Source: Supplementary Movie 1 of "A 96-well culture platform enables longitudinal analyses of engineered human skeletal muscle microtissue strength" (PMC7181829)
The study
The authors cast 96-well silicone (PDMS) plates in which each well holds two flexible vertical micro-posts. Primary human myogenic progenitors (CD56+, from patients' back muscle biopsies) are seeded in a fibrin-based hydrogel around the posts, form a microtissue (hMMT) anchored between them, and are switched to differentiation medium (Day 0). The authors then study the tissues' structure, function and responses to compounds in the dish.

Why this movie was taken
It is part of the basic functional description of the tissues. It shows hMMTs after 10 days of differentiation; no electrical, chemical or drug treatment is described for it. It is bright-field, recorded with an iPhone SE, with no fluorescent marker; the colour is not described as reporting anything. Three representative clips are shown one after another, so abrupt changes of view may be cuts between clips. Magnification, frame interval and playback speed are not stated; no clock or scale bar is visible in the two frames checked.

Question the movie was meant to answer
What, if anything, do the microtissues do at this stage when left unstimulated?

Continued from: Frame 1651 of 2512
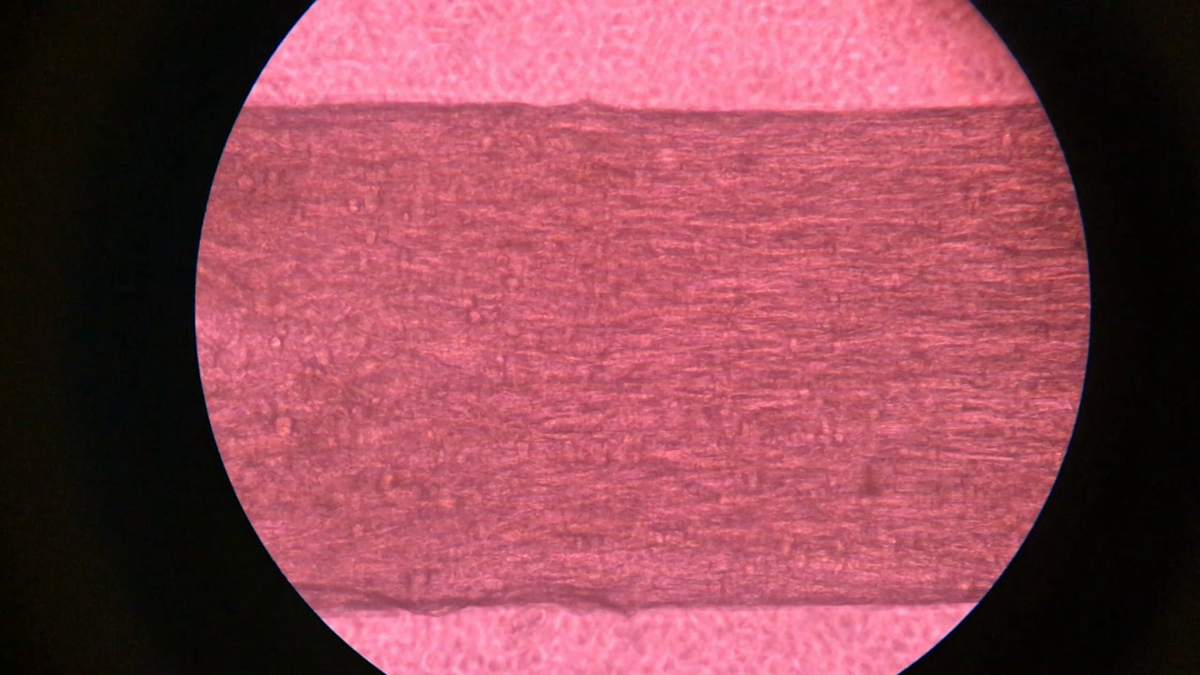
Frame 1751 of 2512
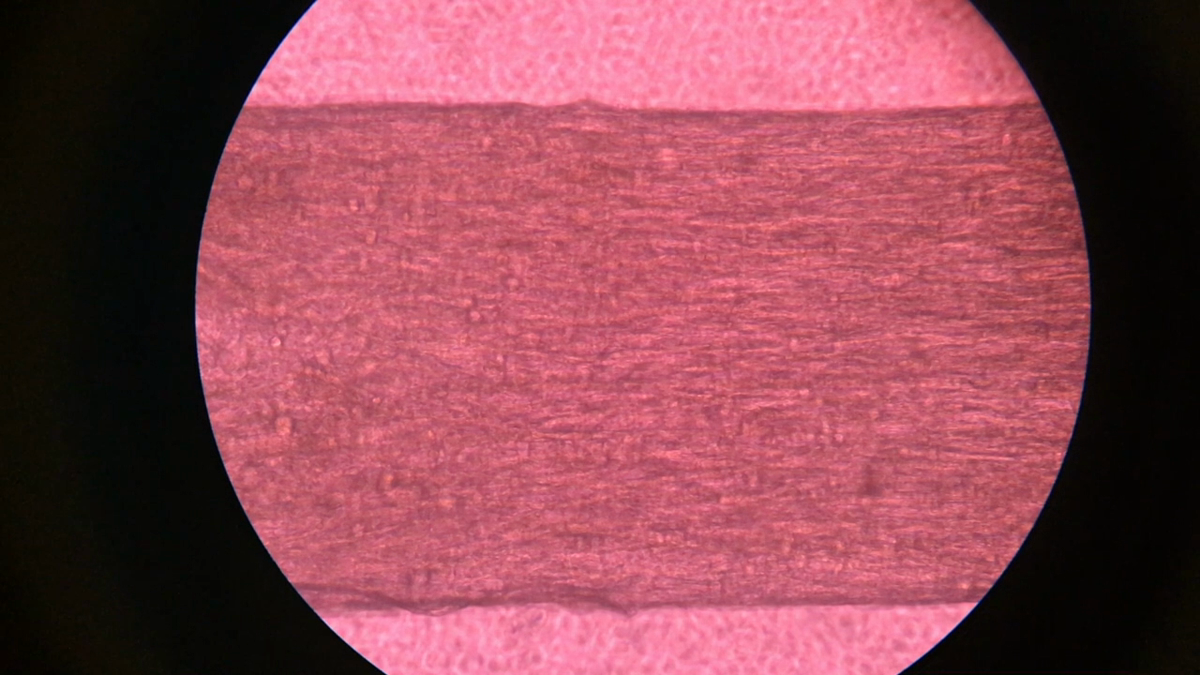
The band of myotubes at the granular end now twitches fast enough to crowd its own relaxation. It fires near frames 1656, 1691, 1721 and 1746, about every 25–35 frames, and its patches no longer lengthen fully before the next pull, so each beat looks smaller from a partly shortened baseline. That is how twitches begin to sum when a new calcium release arrives before the last has been cleared, although calcium is not reported here and the beats remain separate.

The neighbouring group fires once, near frame 1711, after its longest pause so far, so its slower, irregular rhythm has not been captured by the fast one. The straighter margin also completes another cycle.

The strip as a whole gains little tension from this: the distance between its two ends within the view along the active band has decreased by only about 0.2% since the clip began. Quiet tissue in series probably stretches to absorb most of the pull.

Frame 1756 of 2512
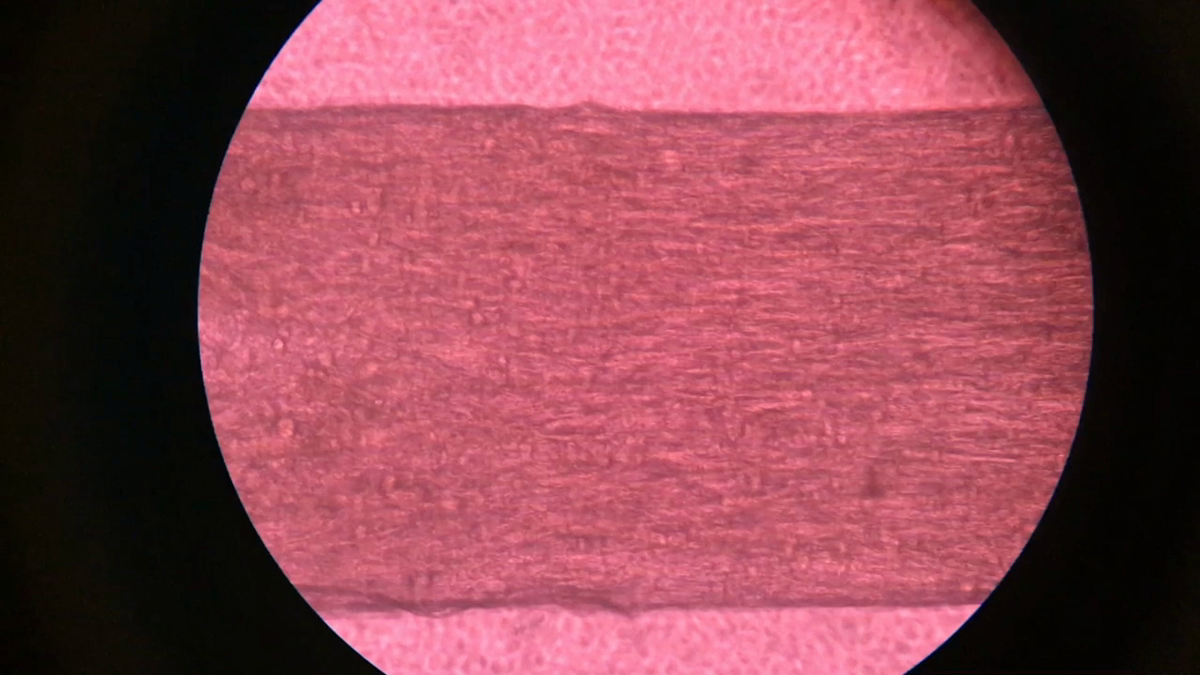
The fast band at the granular end is still partly shortened from its latest twitch and only begins to let go, while the neighbouring slower group sits at its resting length. Two sets of myotubes in different phases within the same few frames are a snapshot of the strip's independent rhythms.

The larger movement here is shared by the tissue, the folded margin and the field outside, so the whole view shifted. The difference between the two groups survives because it rests on the spacing of landmarks within each group and not on their position in the view. Five frames cover only part of a relaxation, so nothing here shows a new contraction.

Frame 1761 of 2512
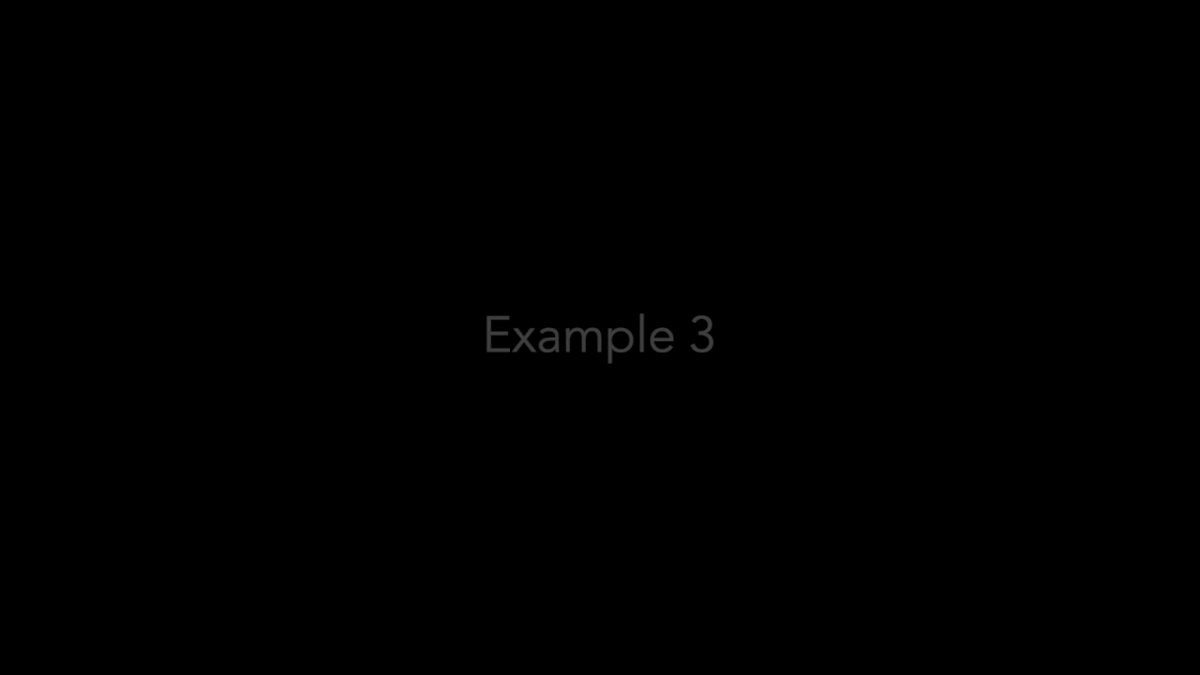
The second muscle strip's record ends here, with its fast band part-way through a relaxation when last seen; the movie cuts to a title card for a third example, so the loss of the view is editorial and not a change in the tissue.

Two strips have now twitched without a stimulus, and both did so in patches with separate rhythms and not as one synchronous unit. That agreement suggests that by this stage some myotubes have working contractile machinery and a membrane or calcium store unstable enough to trigger it, with no nerve needed. It does not reveal whether the trigger is a surface action potential or release from the sarcoplasmic reticulum.

The third example will need its own resting reference, taken across several beats. If it has fewer or more active groups, the difference could reflect maturity, the depth in focus or the region chosen, and bright-field alone could not separate these.

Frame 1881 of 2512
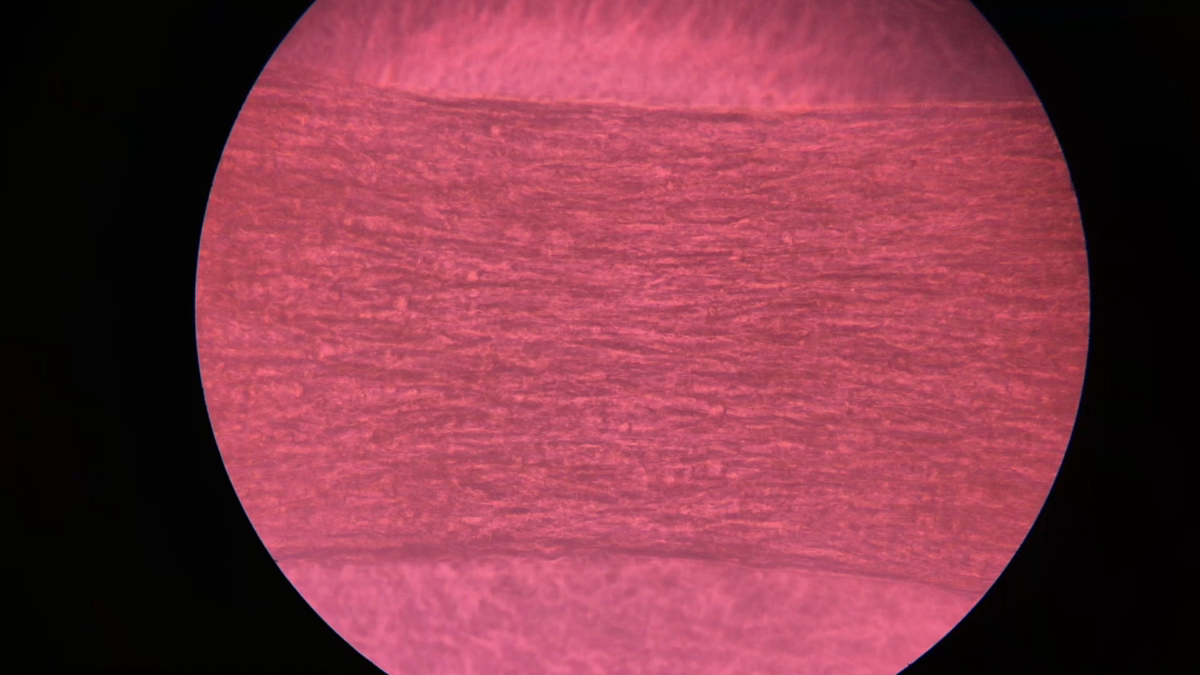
The third example is a wide, dense muscle strip that is slightly narrower at mid-length and flares toward both ends. That shape is expected when cells compact a gel that cannot pull away from its anchors, so the free edges draw inward; the posts themselves are out of view. Streaks run along the strip but look short, slightly wavy and interwoven, with small rounded bodies scattered among them. These streaks are probably overlapping myotubes and matrix at several depths, and the rounded bodies may be unfused or dying cells, but bright-field cannot confirm either.

This is the first view of the tissue, and after two strips that twitched repeatedly it cannot be assumed to show the resting posture. Muscle keeps nearly constant volume as it shortens, so myotubes firing in one patch should pull the rounded bodies together along the axis there, perhaps with slight thickening, while stretching quieter tissue in series. Waviness alone does not show slack or active shortening.

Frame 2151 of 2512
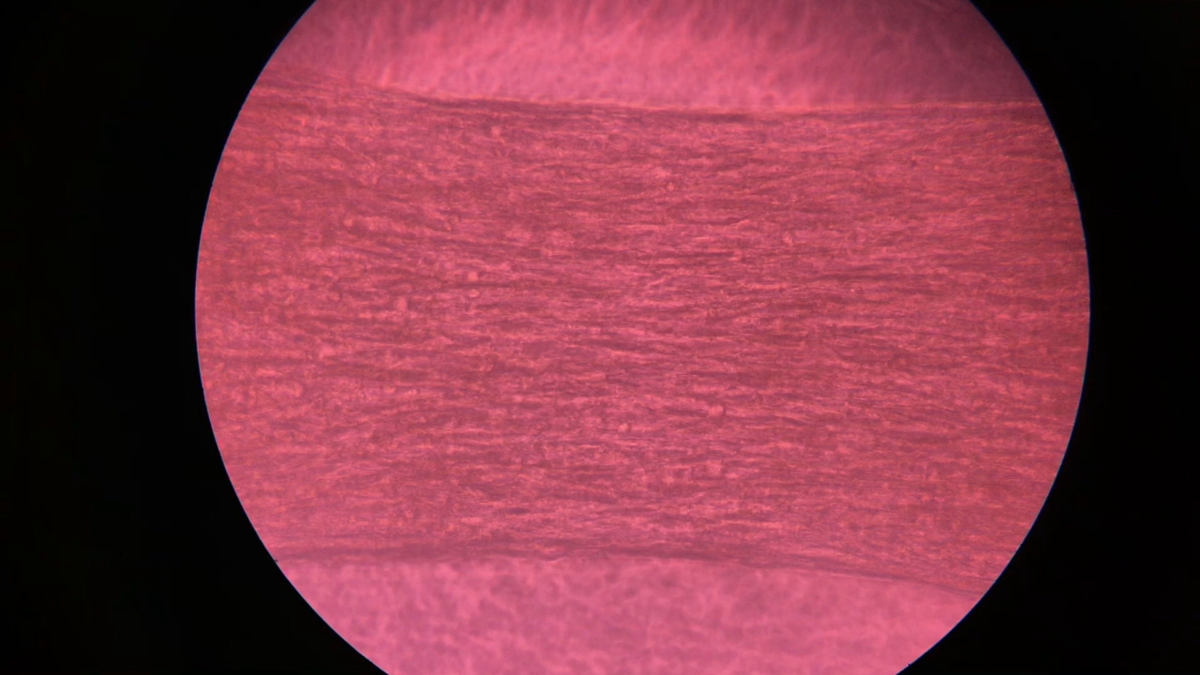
The third muscle strip twitches as well, mainly along one band of myotubes between mid-length and one end. The clip opens part-way through a contraction that has relaxed by about frame 1906, and the band then fires near frames 1936, 1996, 2041, 2086 and 2136, with intervals of 45–60 frames. Each pull develops within about 10 frames and recoils over 15–25.

Two patches along this band shorten together by about 1.5% each, while the stretch between them is pulled longer and bows sideways. Lengthening between two simultaneous contractions argues that both patches are active and that the tissue between them is passive or weaker in series. A single long myotube contracting unevenly, or several fired together, would both look like this.

Most of the strip moves much less than in the other two, and fainter movements elsewhere do not keep this band's beat. Active, coordinated myotubes are therefore probably a minority in this view, with quiet cells and matrix taking up most of their pull.

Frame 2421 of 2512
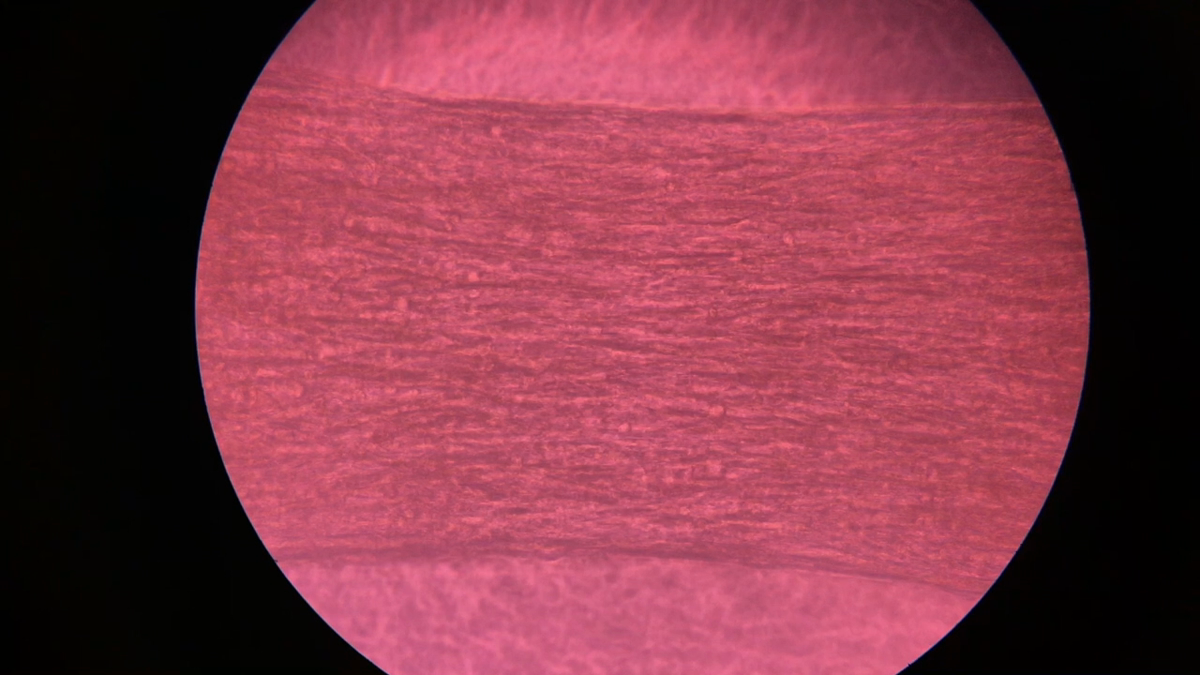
The same band of myotubes in the third strip keeps twitching, six more times, starting near frames 2176, 2216, 2266, 2306, 2351 and 2386, now every 35–50 frames. Its two patches still shorten together by about 1.5% each and return to nearly the same length, so relaxation keeps pace with the faster beat.

The constancy of place, direction and size suggests that the same cells are recruited each time. If new myotubes were joining, the shortening should grow or spread, and it does not. The quickening is therefore more likely a change in how soon those membranes fire again than in how many cells take part.

Between beats the strip's resting length hardly changes. Parts of it creep shorter by less than 0.2% over the clip while the surrounding field holds still, so twitching has not built up into a contracture. Slow non-sarcomeric tension or matrix settling could account for that creep.

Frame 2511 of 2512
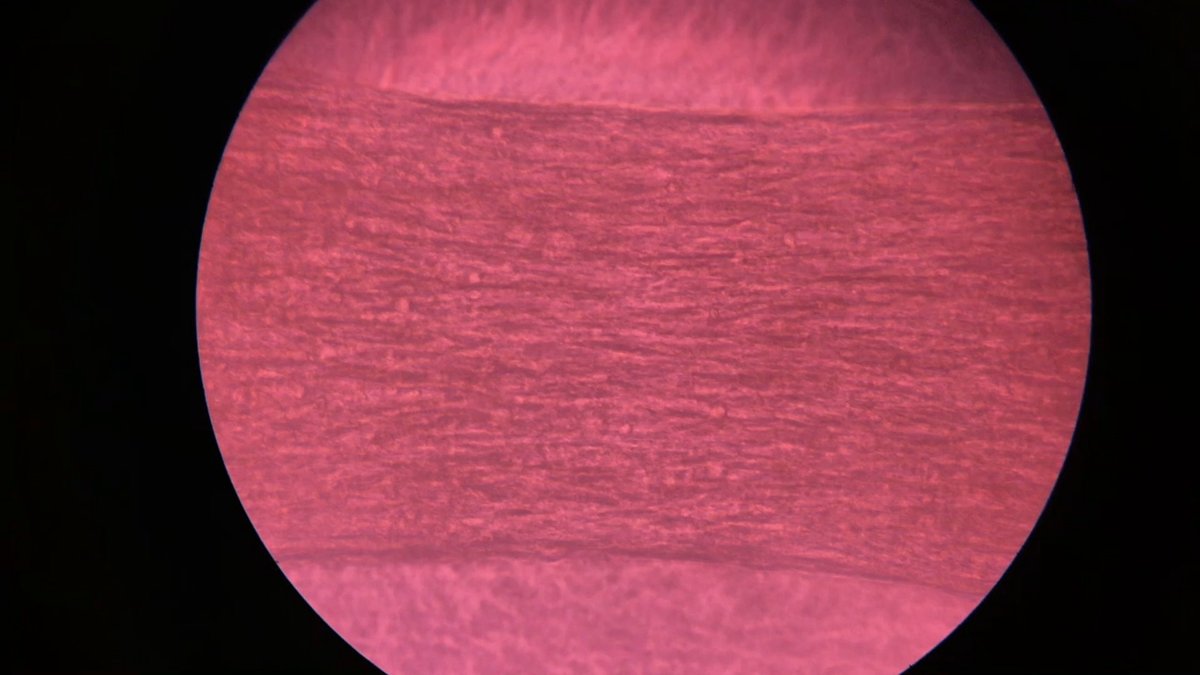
The third muscle strip ends the movie in the middle of a twitch. Its active band fires near frames 2426, 2466 and 2501, about every 35–40 frames, and both patches are still shortened in the last view, one of them beginning to let go. A tiny shift shared with the field outside accompanies that last view, but the landmarks within the band remain closer together than at rest.

Across the three examples, unstimulated strips contract spontaneously in local groups of myotubes, each with its own rhythm, while neighbouring tissue is pulled along and recoils. The main bands also quickened during all three clips, and the one with the shortest intervals stopped relaxing fully.

The sarcomeres of at least some myotubes therefore generate force without nerve or stimulus. What starts each twitch remains unseen: that would take a calcium or voltage reporter, with sodium-channel block to test whether action potentials are required.

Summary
Human myogenic progenitors compact a fibrin gel between two posts, and the resulting tension aligns them as they fuse into myotubes. In mature muscle, depolarisation releases calcium from the sarcoplasmic reticulum and myosin shortens the cell; SERCA then clears the calcium and the cell relaxes. Bright-field shows neither fusion nor calcium, so here these steps are inferred from movement.

Three strips appear (frames 361–986, 1111–1756 and 1881–2511), separated by title cards, and all three twitch. Groups of myotubes shorten locally by about 1–2%, within about 10 frames, and recoil over roughly 15–40, dragging quieter tissue along while the field outside stays still. In the first strip a main group fires about 14 times and a second band keeps its own timing, then stops. In the second, the margins are active from the outset, and two core groups start near frames 1256 and 1316 and stay independent. In the third, one band fires 14 times after the clip opens mid-twitch, and the movie ends during its last beat.

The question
Left unstimulated, these ten-day microtissues contract spontaneously, in repeated local twitches and not as one synchronous unit. The best evidence is that landmarks converge along the axis and recoil inside the strip while the surrounding field does not move (for example frames 751–781, 1311–1361 and 1931–1961). Adjacent core groups in the second strip are essentially uncorrelated, whereas patches within a group shorten together. In the same study's calcium movie of spontaneous activity, different spots likewise brighten without common timing.

Beats come about every 30–120 frames. In the study's stimulated movie, 0.5 Hz twitches are about 60 frames apart; if this movie plays at the same rate, that is roughly 0.25–1 Hz. No strip shows a sustained contracture. The trigger is not visible. Human myobundles also twitch spontaneously after 3–5 days of differentiation, rarely beyond two weeks (PMC4337710), so this may be a passing stage of immature membranes. Maximum force was not tested.

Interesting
1. The main rhythm quickens in all three clips, from about 55–70 frames between beats to about 35, and the fast band in the second strip then relaxes incompletely. I am confident of the change, but not of its cause: warming, cooling, light or handling are possible. Recording at controlled temperature and light, with a voltage or calcium reporter, would separate them.

2. Neighbouring groups keep separate rhythms, yet patches within a group fire together. A group may be one long myotube or several coupled ones, as inferred in young rat cultures (PMC5095645). Confidence in the independence is high. Sparse membrane labelling with calcium imaging, then gap-junction block, would tell which.

3. In the second strip, local shortening is clearest in and near the granular half, not at the long-streaked end, which is mostly carried along. Long visible streaks may therefore be a poor guide to activity. Confidence is moderate, because focal depth differs along the strip. Staining the same tissue for sarcomeric α-actinin after mapping its twitches would test this.

